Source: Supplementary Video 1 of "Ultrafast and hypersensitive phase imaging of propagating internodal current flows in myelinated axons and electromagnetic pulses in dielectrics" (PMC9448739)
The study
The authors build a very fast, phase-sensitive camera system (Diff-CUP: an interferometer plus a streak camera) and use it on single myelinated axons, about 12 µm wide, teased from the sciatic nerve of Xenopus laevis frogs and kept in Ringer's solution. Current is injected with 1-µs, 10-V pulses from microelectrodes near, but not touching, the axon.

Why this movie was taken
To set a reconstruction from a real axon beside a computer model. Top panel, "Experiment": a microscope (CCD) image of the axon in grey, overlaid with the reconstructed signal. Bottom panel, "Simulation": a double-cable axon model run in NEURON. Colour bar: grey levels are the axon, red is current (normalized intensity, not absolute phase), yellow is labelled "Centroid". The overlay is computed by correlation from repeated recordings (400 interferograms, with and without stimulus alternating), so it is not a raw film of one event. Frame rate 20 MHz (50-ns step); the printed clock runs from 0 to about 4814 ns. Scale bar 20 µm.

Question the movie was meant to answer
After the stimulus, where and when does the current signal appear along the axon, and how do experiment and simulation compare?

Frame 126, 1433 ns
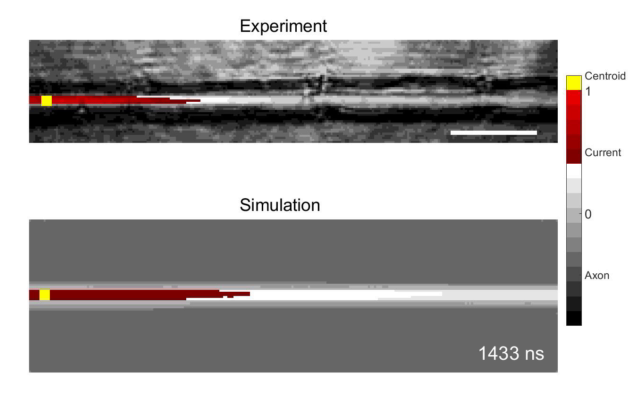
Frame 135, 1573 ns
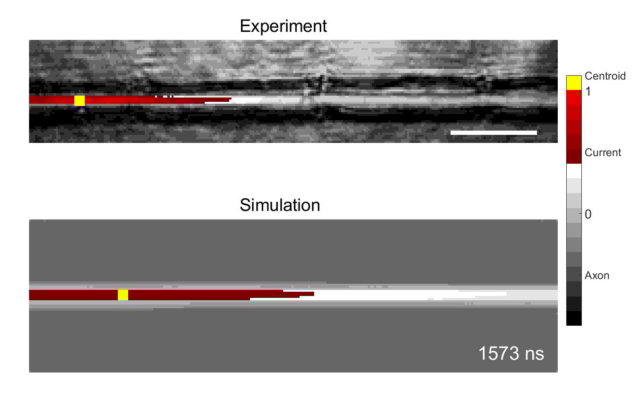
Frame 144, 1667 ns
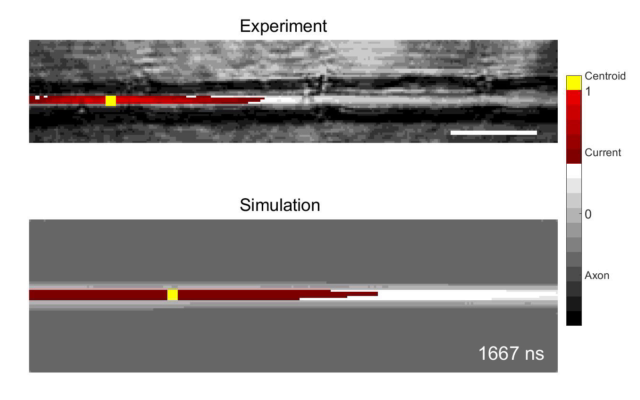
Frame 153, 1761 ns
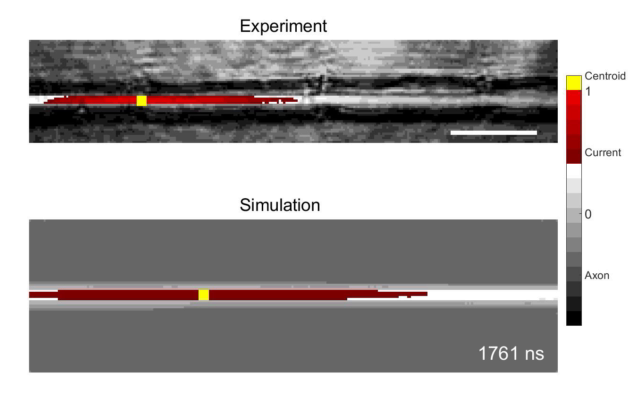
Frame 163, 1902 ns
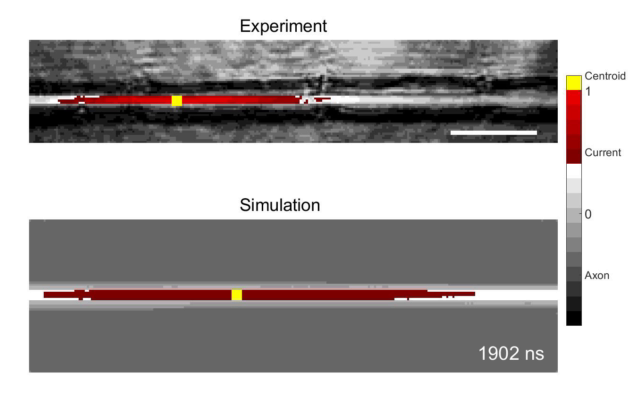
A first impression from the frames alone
Both displayed signals may be too slow for passive spread under classical frog myelin constants. From the note positions, the model's centre squared rises roughly linearly with time, from about 21.6 µm at 1573 ns to about 121 µm near 3546 ns. With peak distance squared equal to 2Dt, this implies an effective D of roughly 0.0036 m²/s. Established, recalled and to be verified: textbook values for a large frog fibre are about 140 MΩ/cm axial resistance and 10-16 pF/cm myelin capacitance, giving D near 0.05 m²/s, about ten or more times larger. Such a fibre would charge 120 µm in about 0.1-0.2 µs, so the field should rise almost together. The notes call the speed fast compared with impulses, yet it looks slow for internodal spread. Axolemma charging through the narrow periaxonal space should be far slower than either displayed signal, so neither simple limit matches.

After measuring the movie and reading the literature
Slow nerve model traced to rat-brain myelin values
The simulated signal in this frog-nerve movie spreads about ten times more slowly than textbook frog myelin values allow, probably because the model uses values fitted to thin rat brain axons, while the "experimental" signal follows a fitted constant-speed path and cannot test how current really spreads.

What could not be tested comes first: the authors' code, blind peak picking on raw traces, and electrode distance and myelin anatomy were not available.

When current enters a myelinated internode, voltage spreads by diffusion set by core resistance and myelin capacitance. Large frog fibres have thick, low-capacitance myelin, so 120 µm beside the source should charge almost together.

The reader's numbers hold for the one simulation. Its centre squared grows linearly with time (R² 0.998; D 0.0035 m²/s). Allowing for pulse length and a nearby source, D is 0.003-0.01; a source about 1 mm away would allow larger values with a moderately poor fit. Frog values, quoted from Tasaki in a later paper, give 0.045-0.071. With these, my double-cable run crosses 7-116 µm in 20-50 ns; the movie model needs 1931 ns.

The likely cause is in the supplement. Table 1 carries double-cable constants whose two periaxonal values are those of Cohen and colleagues for rat cortical axons with 5-19 wraps. On a 12-µm core they give 205 pF/cm, 13-20 times frog capacitance, and 1928 ns. Only one of four Table 1 settings matched so closely; the others gave 1266, 2911 and 10,980 ns. The size is explained, the exact match is partly luck.

The experimental panel differs. All six axons move at nearly constant speed, each 1.035-1.051 times its tabulated value. Methods say the videos merge time shifts into the camera image, and speeds come from linear fits. Signal regions were chosen partly for matching simulated and reported speeds. Supplementary Fig. 10 curves have points about 2 µs apart by eye, longer than the 1.76 µs crossing; and swings outside the marked window exceed those inside, though its control is flatter. So the path carries no independent shape information, and panel agreement is weak evidence. Whether a real signal lies underneath is untested.

Nor does 70 m/s alone break cable theory: a source 0.6-0.9 mm away gives 60-75 m/s with normal constants. The text says imaging was near the electrode, and the predicted pulse is far too wide, so I give this 0.1.

Verdict: the one model is slow for a frog fibre because of borrowed constants (about 0.85). "Both signals too slow" is only partly supported. The slow-axolemma claim is incomplete, since an early across-axolemma component accompanies the core signal. One search found no printed critique. This is a modelling and display problem, not new biology.

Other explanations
A. Real diffusion from a distant source at normal frog constants. For: local speed is about D/x, so a source 0.6-0.9 mm away gives about 60-75 m/s, nearly straight, with 5-7 µs latency; Fig. S11b peaks at about 17-18.7 µs and the Fig. 3d marker is at about 11 µs, if comparable. Against: the text says imaging was done "near the injected electrode"; Supplementary Fig. 9 draws electrodes beside the field, not to scale; predicted width about 50 µs against a few µs plotted, although template matching may lose the tail. No distance found. 0.1. Because it is open, "too slow" is not established for the experiment.
B. Noise or stimulus artefact selected by expected slope. For: bumps of similar size by eye in controls (Figs 3e, S11a); in Fig. S10e the swings at about 25-35 µs, outside the marked signal window, are larger than those inside it; success below 40%; speed-matched selection. Against: authors required signal with stimulus and not in control, and the Fig. S10c control is flatter than S10e. About 0.5; untested without raw data.
C. Scale or clock error. Against: 6 of 6 speeds within 5.1% of the table. 0.02.
D. Really high-capacitance or loosened myelin in teased fibres. No anatomy of the imaged fibre found. 0.04.
E. Slow axolemma charging as the displayed signal. A slow mode exists (D about 1e-7 to 3e-6), but in my run the across-axolemma voltage peaks within about 10 ns of the core voltage, so "far slower" is incomplete. 0.03.

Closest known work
Nearest: PMC6978798 Cohen et al. 2020 (opened): source of the double-cable model, rat L5 axons with 5-19 lamellae. Same model; different animal, fibre size and myelin.
PMC9448739 (source; opened): constants, speeds and method; mismatch not found.
PMC6818808 Schmidt and Knösche 2019 (opened): quotes frog capacitance and resistivity from Tasaki 1955 and Goldman and Albus 1968, originals not opened. No Diff-CUP in passages read.
PMC5766232 (opened): about 100 wraps cut capacitance about 100-fold; internode voltage treated as linear at once. Same principle.
PMC10721845 (opened): double-cable internode as low-pass filter.
PMC7351862 (opened): argues cable theory is too slow, the opposite worry.
Left as new: only the bookkeeping that this one simulation borrows rat-cortex myelin and so is slow for a frog fibre, and that the experimental paths are fitted. No printed critique found (one search).

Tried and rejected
One diffusive law for both panels: rejected; experiment linear (rms 0.15 µm), square-root path misses by 8 µm. Scale or clock error: rejected. Clock-change detector returned nothing (wrong crop or threshold), so supplied times were used. Smaller axon with Table 1: 1 µm far too slow. Speed independent of source distance: rejected by the distance sweep; its 1300-µm, D = 0.0455 row ran past the time window and is discarded. First distance fit stopped at 160 µm and overstated how badly large D fits; extended in a check. Searches for open Xenopus internode measurements or the original frog papers gave none.

